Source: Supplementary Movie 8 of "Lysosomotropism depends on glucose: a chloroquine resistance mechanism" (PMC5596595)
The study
The authors treat 4T1 cells, a metastatic breast cancer line, with chloroquine (CQ, 25 µM), a weak base that accumulates in lysosomes. They combine it with withdrawal of different nutrients and compare cell viability, growth and morphology.

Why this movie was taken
It is one of eight live-imaging movies, apparently covering four media (full nutrient; serum-free; serum- and glucose-free; serum- and amino-acid-free), each with or without CQ. The individual caption is not available; from its place as the last of the series, this is probably serum and amino-acid starvation (Earle's balanced salt solution) with CQ, but that is not certain. Single panel, grey-scale transmitted-light view from an Incucyte Zoom, with no fluorescent marker. One image per hour; the printed clock runs from 0:00 to 23:00 of the treatment period. Scale bar 100 µm.

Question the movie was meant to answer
Do the shape, attachment and area covered by the cells change during about a day in this condition, and if so, how and when?

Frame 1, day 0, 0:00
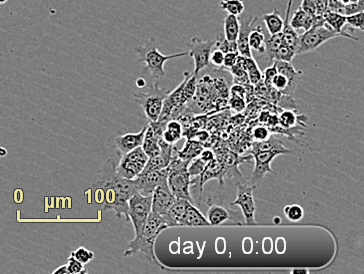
These are 4T1 mouse mammary carcinoma cells, an epithelial line that grows as loose islands and keeps migratory habits. Each cell holds itself flat through integrin adhesions tied to a tensioned actin cytoskeleton, and keeping up that spread shape takes a steady supply of ATP and new protein. When outside nutrients run out, cells typically turn down mTORC1 (for amino acids) or switch on AMPK (for glucose) and raise autophagy, digesting their own contents in acidic lysosomes; which nutrients are missing here is not established. Chloroquine, if present as is likely, becomes protonated and trapped in lysosomes, which swell while autophagosome fusion and degradation fail. The experiment asks whether cells can stay spread and attached when supply and recycling are both restricted.

At the start of the record most cells are still well anchored: those at the island's edge extend thin, ragged lamellae and tapered processes onto open substrate, and one joins a neighbour by a long, straight process. Nuclei with dense nucleoli are visible in many flat cells. The island's centre is crowded, with one very broad cell whose granular middle is ringed by a smooth margin. Many compact, rounded cells sit on or beside the island; they could be mitotic, loosely attached or dying, and a single frame cannot tell which. The dark cytoplasmic granules may include lysosomes, but without a marker they cannot be assigned to chloroquine.

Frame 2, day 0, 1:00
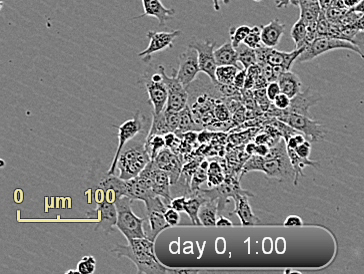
After one hour the cells still have working adhesions and active actomyosin, so the stress has not yet disabled the machinery that keeps them spread. They rearrange instead of shrinking together: cells along the island's upper margin have packed into a flatter, more continuous sheet with clear nuclei, and a broad, ragged lamella fans over open substrate on the right flank. On the left edge a cell has become elongated with a long tapered tail, the shape of a cell pulling its body forward while its rear stays anchored. The long process that joined two neighbours is gone, so that contact was transient; hourly sampling makes it uncertain which outlying cell held it.

The island's centre behaves differently: below the broad cell, dark rounded bodies now crowd into a band along a straight seam. They are probably cells heaped on one another or not yet spread, and none can be called newly dying. Existing ATP, proteins and amino acid pools probably support the activity at the edge, even if nutrient signalling and lysosomal function have already changed. The broad central cell keeps its smooth margin and granular middle.

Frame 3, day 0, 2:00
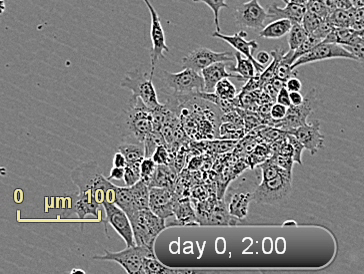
The cells are spreading overall: most of the dark rounded bodies that crowded the island's centre an hour ago have given way to flat, granular cells, so their rounding was mostly not death. Across the view such dark, compact bodies fall from about 24 to 14. The island also keeps moving. The row of cells along its upper margin, which had looked like a nearly continuous sheet, has loosened into broader individual cells with thin lamellae and fine processes; that closer packing was temporary. Spindle-shaped cells now lie between this margin and the neighbouring island, and an elongated cell at the upper left reaches the island's edge by a slender process. Such stretching requires traction at both ends, which points to intact integrin anchorage and myosin contractility. Faint, broad lamellae also extend at the lower left.

Smooth, rounded cells remain near the right flank and upper gap, and some darker ones at the left. They could be entering mitosis or losing adhesion; hourly images do not separate these. The broad granular cell remains spread, so any lysosomal block by chloroquine has not yet produced visible collapse.

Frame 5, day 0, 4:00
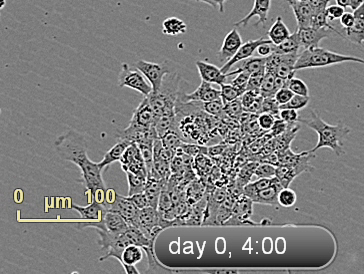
The cells are still crawling and re-forming adhesions, so four hours of treatment has not stopped actin-driven spreading. On the right flank, some of the tight group of rounded cells have flattened and now show clear nuclei with nucleoli, mostly in the second hour. This weakens death as the explanation for those cells; they may be respreading after mitosis, although no division was caught. Nearby, a star-shaped cell pulls away from the island but stays tethered beside a curved gap, while on the left a cell pushes a broad lamella outward, so the island's outline loosens at both sides.

Several upper-margin cells have become narrower and more sharply outlined, probably because contractility is outweighing protrusion. The long cell at the upper left shortened within an hour; a knobbly, blebbed body now lies near its last position. It could be that cell dying, or drifting debris. The broad central cell remains spread, its granules coarser and more clustered, which fits swollen lysosomes but does not prove them.

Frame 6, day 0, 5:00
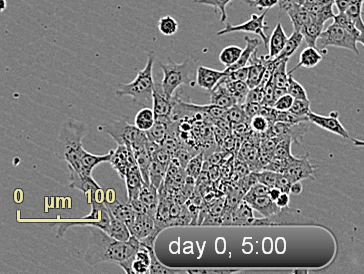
The cells' behaviour is diverging, though the sheet still holds: some lose anchorage while their neighbours keep crawling. The long spindle cell at the upper right appears to have pulled into a dark, rounded body held to the island by one thin strand. That fits failing adhesions while actomyosin still contracts, leaving a retraction fibre. The star-shaped cell on the right flank has probably narrowed into a tapered form with a long outer tail. Smooth cells have also rounded up at the upper and left margins; these may be entering mitosis or detaching.

In the lower right, a round cell has given way to small, dense bodies. This suggests apoptotic fragmentation, although a division between images is possible. The blebbed body above the island stayed nearby but became smoother, weakening the drifting-debris reading without proving death.

Elsewhere, flat cells keep clear nucleoli and extend ragged lamellae, so starvation and any lysosomal block have not disabled protrusion across the population.

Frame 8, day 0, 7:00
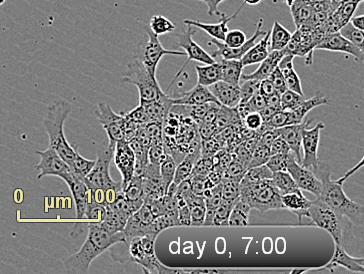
The cells still have enough energy and adhesion to divide and respread seven hours in, so this interval shows repair of shape more than loss. On the left margin, a smooth round cell became a tight pair within one hour, and the pair had flattened into the sheet by the next. This is probably a completed mitosis, supporting the mitotic reading of that round cell.

The tethered, rounded body at the upper right is gone and spread cells now occupy the area; it may have respread, so my failing-adhesion reading was too strong. The dense bodies at the lower right gave way to a single granular cell with a ragged attached edge, which also weakens apoptotic fragmentation. The left-edge cells pushed out a broad fan, and the right flank gained spread cells.

One dark round cell inside the island stayed rounded throughout, which fits arrest or death better than brief mitosis. The broad cell keeps its coarse granules, without collapse.

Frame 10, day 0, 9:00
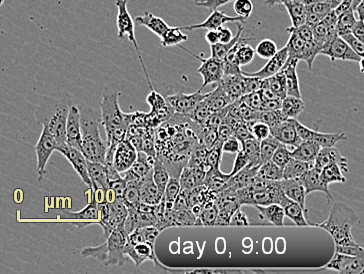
The cells are now pulling hard against their contacts while still dividing and crawling. In the middle of the island, a smooth-walled gap opened between 8:00 and 9:00, with a compact, dark cell at one end. That cell has probably rounded up faster than its neighbours could spread to fill the space. Mitotic rounding or the retraction of a failing cell would both do this; whether it respreads will help separate them.

At the upper left, a cell stretched out by 8:00, and its body then moved away, trailing a tail some 70 µm long still anchored to the island. Its rear adhesions are apparently releasing more slowly than its body advances. Near the upper margin, a round cell gave way to a tight pair, probably another division, and other cells there rounded up.

The dark round cell inside the island persists, further weakening brief mitosis. The broad cell's granules now more clearly encircle its nucleus, consistent with perinuclear lysosomes but unproven, and it stays spread.

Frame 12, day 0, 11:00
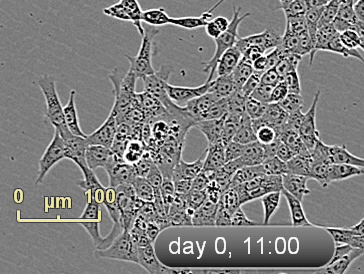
The cells still repair gaps in the sheet, but by 11:00 pulling outweighs spreading in several places. The gap in the island had closed by 10:00, with its compact, dark cell no longer distinct and the broad cell's margin extended toward it, so that cell's outright failure now looks less likely. An hour later a new smooth-walled gap lies beside the broad cell, whose flank has drawn back while a taut arm stays attached above. This is its first clear partial retraction, and its granules have gathered into larger dark clumps, perhaps swollen lysosomes or engulfed debris.

The large granular cell to its left rounded up, then became a compact, lobed body. That could be apoptosis or an abnormal division. A round cell in the upper gap became a pair that settled into the sheet, probably dividing, and cells there now bridge to the neighbouring island.

At the left edge, broad lamellae narrowed into spindles between concave margins, consistent with actomyosin tension. The dark round cell persists.

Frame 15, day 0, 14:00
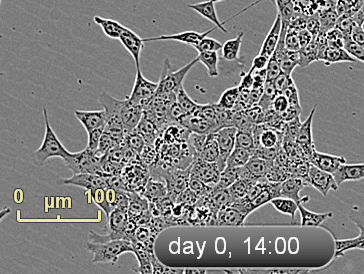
The cells still divide and close holes 14 hours in, but contraction is reshaping the island's edge. In the upper gap, a large round cell with a dark bar across it at 12:00, probably a metaphase plate, gave way to a tight pair at 13:00; by 14:00 cells there were attached and spread. This is the clearest division so far, and its daughters probably rebuilt adhesions within an hour. The hole beside the broad cell narrowed and closed by 13:00, so that retraction was local and repairable. The lobed body to its left flattened by 12:00 into a coarsely granular cell, weakening my apoptosis reading.

Meanwhile, left-edge cells drew in into triangles with concave margins, and the bridge to the neighbouring island became taut and narrow, consistent with shared actomyosin tension. A lamella entering the upper gap at 13:00 sharpened into an arm reaching the new cells. Coarse granules are more prominent in the neighbouring island, perhaps swollen lysosomes or crowding. The dark round cell persists.

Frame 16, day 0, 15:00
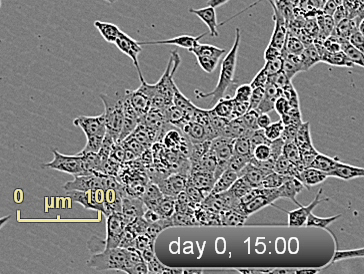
The cells are trading long-range attachments for shorter, tighter shapes at the island's edge, yet single cells can still spread fast. The arm that had reached the newly divided cells has let go and stands as a short forked stump, and those cells have drawn into a compact triangle. On the left edge, the triangular cell has pulled in its long upward spike. Failure of outer adhesions under actomyosin tension would explain these losses, but so would ordinary protrusion turnover.

Beside the gap, a compact cell has probably become a spindle about 90 µm long, with a thin lamella toward the island's margin. That needs new adhesions and actin assembly, arguing against general energy failure.

A small hole has opened in the island's right part among rounded, granular cells, and another cell rounded at the margin above; mitosis or failing adhesion could explain either. The broad cell's granules have condensed into a denser clump while it stays spread. The dark round cell persists.

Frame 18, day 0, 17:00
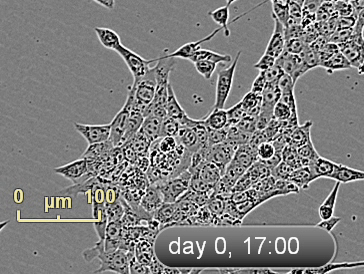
The cells are rebuilding several attachments they had lost, which favours ordinary protrusion turnover over lasting adhesion failure. The forked stump I read as a loss had spread into a thin, broad lamella by 16:00, and by 17:00 it reaches the outlying cells' long process; the lower cell of the upper-left pair has replaced its thin tether with a broad contact. On the right flank, the star-shaped cell apparently rounded up by 16:00, then elongated again on a taut process to the island, so hourly rounding need not mean death.

Protrusions are also short-lived: the spindle in the upper gap threw a ruffled fan toward the neighbouring island at 16:00 and withdrew it within an hour. Rounded cells beside the small hole flattened first, and the hole closed by 17:00.

The island's lower right margin is now smooth and concave, consistent with tension. The broad cell's coarse granules are packed into a rounded mass, perhaps swollen lysosomes or engulfed material. The dark round cell persists.

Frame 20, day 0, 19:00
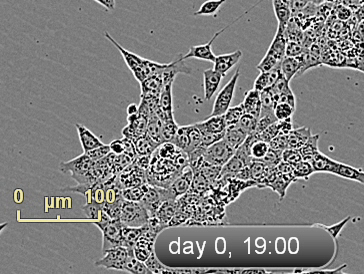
Some cells now appear to be failing at the edge and inside the island while their neighbours still crawl. The lower right margin kept a sharp edge until 18:00; within the next hour its cells gathered into a dark, ragged clump and the edge drew back by tens of micrometres. Adhesions there probably gave way under actomyosin tension, perhaps with death of the edge cells.

Death also looks more likely on the left: a cell cluster blebbed at 18:00, and a compact, dark body lies nearby at 19:00. Dark fragments persist from 18:00 on the right flank, and a new blebbed body sits at the upper left margin. Combined nutrient and lysosomal stress could explain this, but the movie cannot separate their effects.

The broad cell's flat rim has probably narrowed around its granular mass, suggesting that it is starting to round up. Yet the spindle in the upper gap threw and withdrew another fan, and the outlying cells respread, so actin remodelling continues. The dark round cell persists.

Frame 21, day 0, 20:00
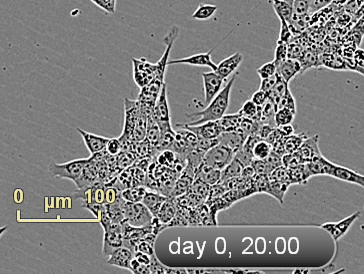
The cells at the lower right have stabilised their edge without winning back the ground they lost an hour ago. The dark, ragged clump there has given way to spread cells behind a smooth concave margin, so my suggestion of edge-cell death looks weaker. Yet the margin still lies some 20 to 30 µm inside its 18:00 position at the deepest part, and less than a tenth of the lost area is covered again. Adhesions probably re-formed behind the retracted line under continuing tension, sealing the edge rather than reversing the contraction. The broad cell has lost its sharp rounded outline and blends into its neighbours, so it was not committed to rounding up; its coarse granular mass remains.

The spindle in the upper gap sends a forked lamella along the island's margin, and two nucleus-like profiles suggest a binucleate cell or two overlapping cells. At the upper left, one cell has withdrawn its long spike while its neighbour extends upward to meet an outlying cell's new process. Actin assembly and adhesion therefore still work locally.

Toward the neighbouring island, however, several cells have become compact and beaded, perhaps from contraction, mitosis or weakening adhesion. The dark round cell persists.

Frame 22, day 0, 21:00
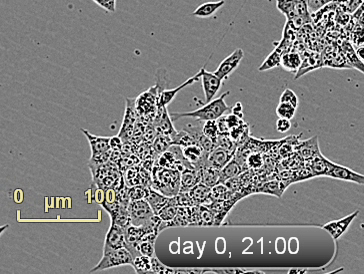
The cell bridge between the two islands has broken, the largest loss of attachment so far; the share of the view covered by cells drops from about 44% to 39%, the steepest hourly fall yet. The compact, beaded cells that formed it now lie in three places: a rounded, granular clump on this island's upper margin, a separate group of three compact cells in the bare gap, and probably part of the neighbouring island's edge, where pointed cells still face the break. The new margin is smooth and concave, so actomyosin tension probably pulled the bridge apart where adhesions were weakening. Small blebbed bodies at the clump suggest that some cells are dying, but earlier rounding reversed, so the others could respread.

The left edge also drew in its outermost cell. Yet the outlying cell at the upper left moved its body tens of micrometres toward the island along a taut process, so traction survives. The spindle still shows two nuclei as it turns, favouring a binucleate cell. The broad cell has regained a sharp, smooth outline, now elongated around its granules and nucleus, so its boundary comes and goes instead of being lost. A newly rounded cell near it has a curved dark band, possibly mitotic chromosomes. The dark round cell persists with a weaker halo.

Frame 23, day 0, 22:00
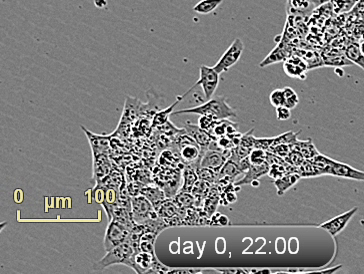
The cells are losing anchorage along another edge, while a few still spread. The lower right margin, smooth and taut at 21:00, has given way again: it has drawn back roughly another 5 to 15 µm, a smaller step than the 19:00 retraction, leaving beaded, granular clumps and a cell trailing a pointed tail. Actomyosin tension probably exceeded what adhesions could hold; after the earlier retraction the ragged cells flattened again, so death cannot be assumed.

The three stranded cells have rounded further into a cluster instead of respreading, making recovery less likely. The upper-margin clump has loosened but remains blebbed, and a rounded cell on the neighbouring island has become more sharply knobbly. The long fine strand into the upper gap is gone, and another cell has withdrawn its body, leaving a beaded tether.

Yet the binucleate-looking cell fans a ragged lamella over the clump, and a granular cell on the upper left margin has apparently flattened. The possible mitotic cell stays round with a denser centre, leaving mitotic delay or death open. The dark round cell persists.

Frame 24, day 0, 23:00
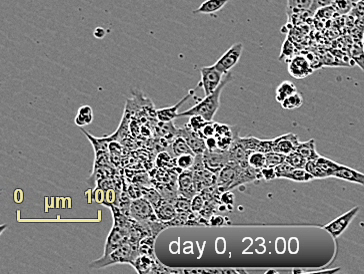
The cells at the lower right have smoothed their margin again without recovering ground: most of the ragged clumps and the pointed tail have given way to thin, flat cells behind a concave edge, but that edge lies no farther out than an hour ago and the covered area there is slightly smaller. Adhesions probably re-formed along a shorter line, so the island's right arm is now narrower, and small dark, blebbed bodies remain along the edge. Actin assembly and adhesion still work locally. The binucleate-looking cell has swapped its fan for a long arm running up beside the outlying pair.

Not every cell recovers. The stranded cluster is now two or three knobbly, blebbed bodies packed together, and the upper-margin clump has tightened again, so death is increasingly likely in both. A pointed cell on the neighbouring island has pulled in its spike. The possible mitotic cell stays compact, with no clear daughter pair, favouring arrest or death. A blebbed body beside the left spike probably drifted in after detaching elsewhere.

After 23 hours most cells remain attached; damage is patchy, and this movie alone cannot assign it to chloroquine or starvation.

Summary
These carcinoma cells stay spread by balancing actin-driven protrusion and adhesion against actomyosin pull. Starvation normally raises lysosomal recycling, and chloroquine blocks it; neither is directly visible here. At 0:00 cells at the island's edge extend thin, ragged lamellae, and by 2:00 many rounded cells in its centre have flattened. Through 5:00 to 14:00 they crawl, respread, close gaps and probably divide, most clearly between 12:00 and 14:00. The balance then shifts toward contraction: left-edge cells become triangles and spindles from about 11:00, and margins become smooth and concave. The lower right edge draws back by up to about 30 µm at 19:00 and again, less, at 22:00. Each time its cells flatten behind a new smooth edge but do not win back the lost ground. The bridge to the neighbouring island breaks by 21:00, and its stranded cells end as blebbed bodies, probably dying. Most cells remain attached. Failure is late and patchy, strongest along the bridge and margins under tension, while isolated outlying cells stay spread. This suggests, without proving it, that adhesion maintenance falls behind contraction.

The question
Yes for this condition: shape, attachment and covered area all change. Ragged lamellae at 0:00 and 5:00 give way to tapered cells and taut, concave edges by 14:00. Attachment mostly holds until 19:00, then fails locally: the bridge present at 19:00 is absent at 23:00, where rounded, blebbed cells lie in the gap. Cells cover about 39% of the view at 0:00, 57% near 10:00 and 36% at 23:00, though some enter and leave it. Dark, compact bodies about double between 19:00 and 23:00, from 16 to 33.
The other movies set this in context. This movie is a close-up of the Movie 7 field, and the other movies examined pair in the same way, so Movie 7 is not a separate control. In Movies 1 and 2 cells spread to cover most of the view by 23:00, whereas in Movies 5 and 6 the islands break into blebbed clumps by about 20:00. This condition lies between: growth stalls, but most cells survive. After 24:00, when all the fields shift together and the medium was probably changed, the Movie 7 cells spread and cover about 48% of their field by 47:00, up from about 26% at 22:00, so the contraction was largely reversible; in Movie 5 they do not recover. Which medium and drug each pair had is not established, so the cause cannot be assigned.

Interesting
First, a dark round cell inside the island, probably the same one throughout, stays round from about 4:00 to 23:00, often with a clear halo that is weaker after 20:00. It could be an engulfed cell (entosis, which glucose starvation, and combined glucose, amino acid and serum starvation, promote in other work [PMC5601622]), arrested or dead. Low confidence; membrane labels in mixed-colour cells, a DNA dye and confocal sections would test it.

Second, the lower right margin retracts in steps and reseals at each new position within an hour, twice. This suggests bursts of contraction followed by new adhesion along a shorter edge. The steps are measured, the mechanism a guess; image every few minutes with actin and paxillin reporters, with and without a ROCK inhibitor.

Third, the broad cell gathers its granules into a rounded mass that is striking at 19:00; its separate outline fades at 20:00 and returns at 21:00. Swollen lysosomes or engulfed debris are both plausible, with low to moderate confidence; LAMP1 and LC3 reporters plus labelled debris, with and without chloroquine, would separate them.

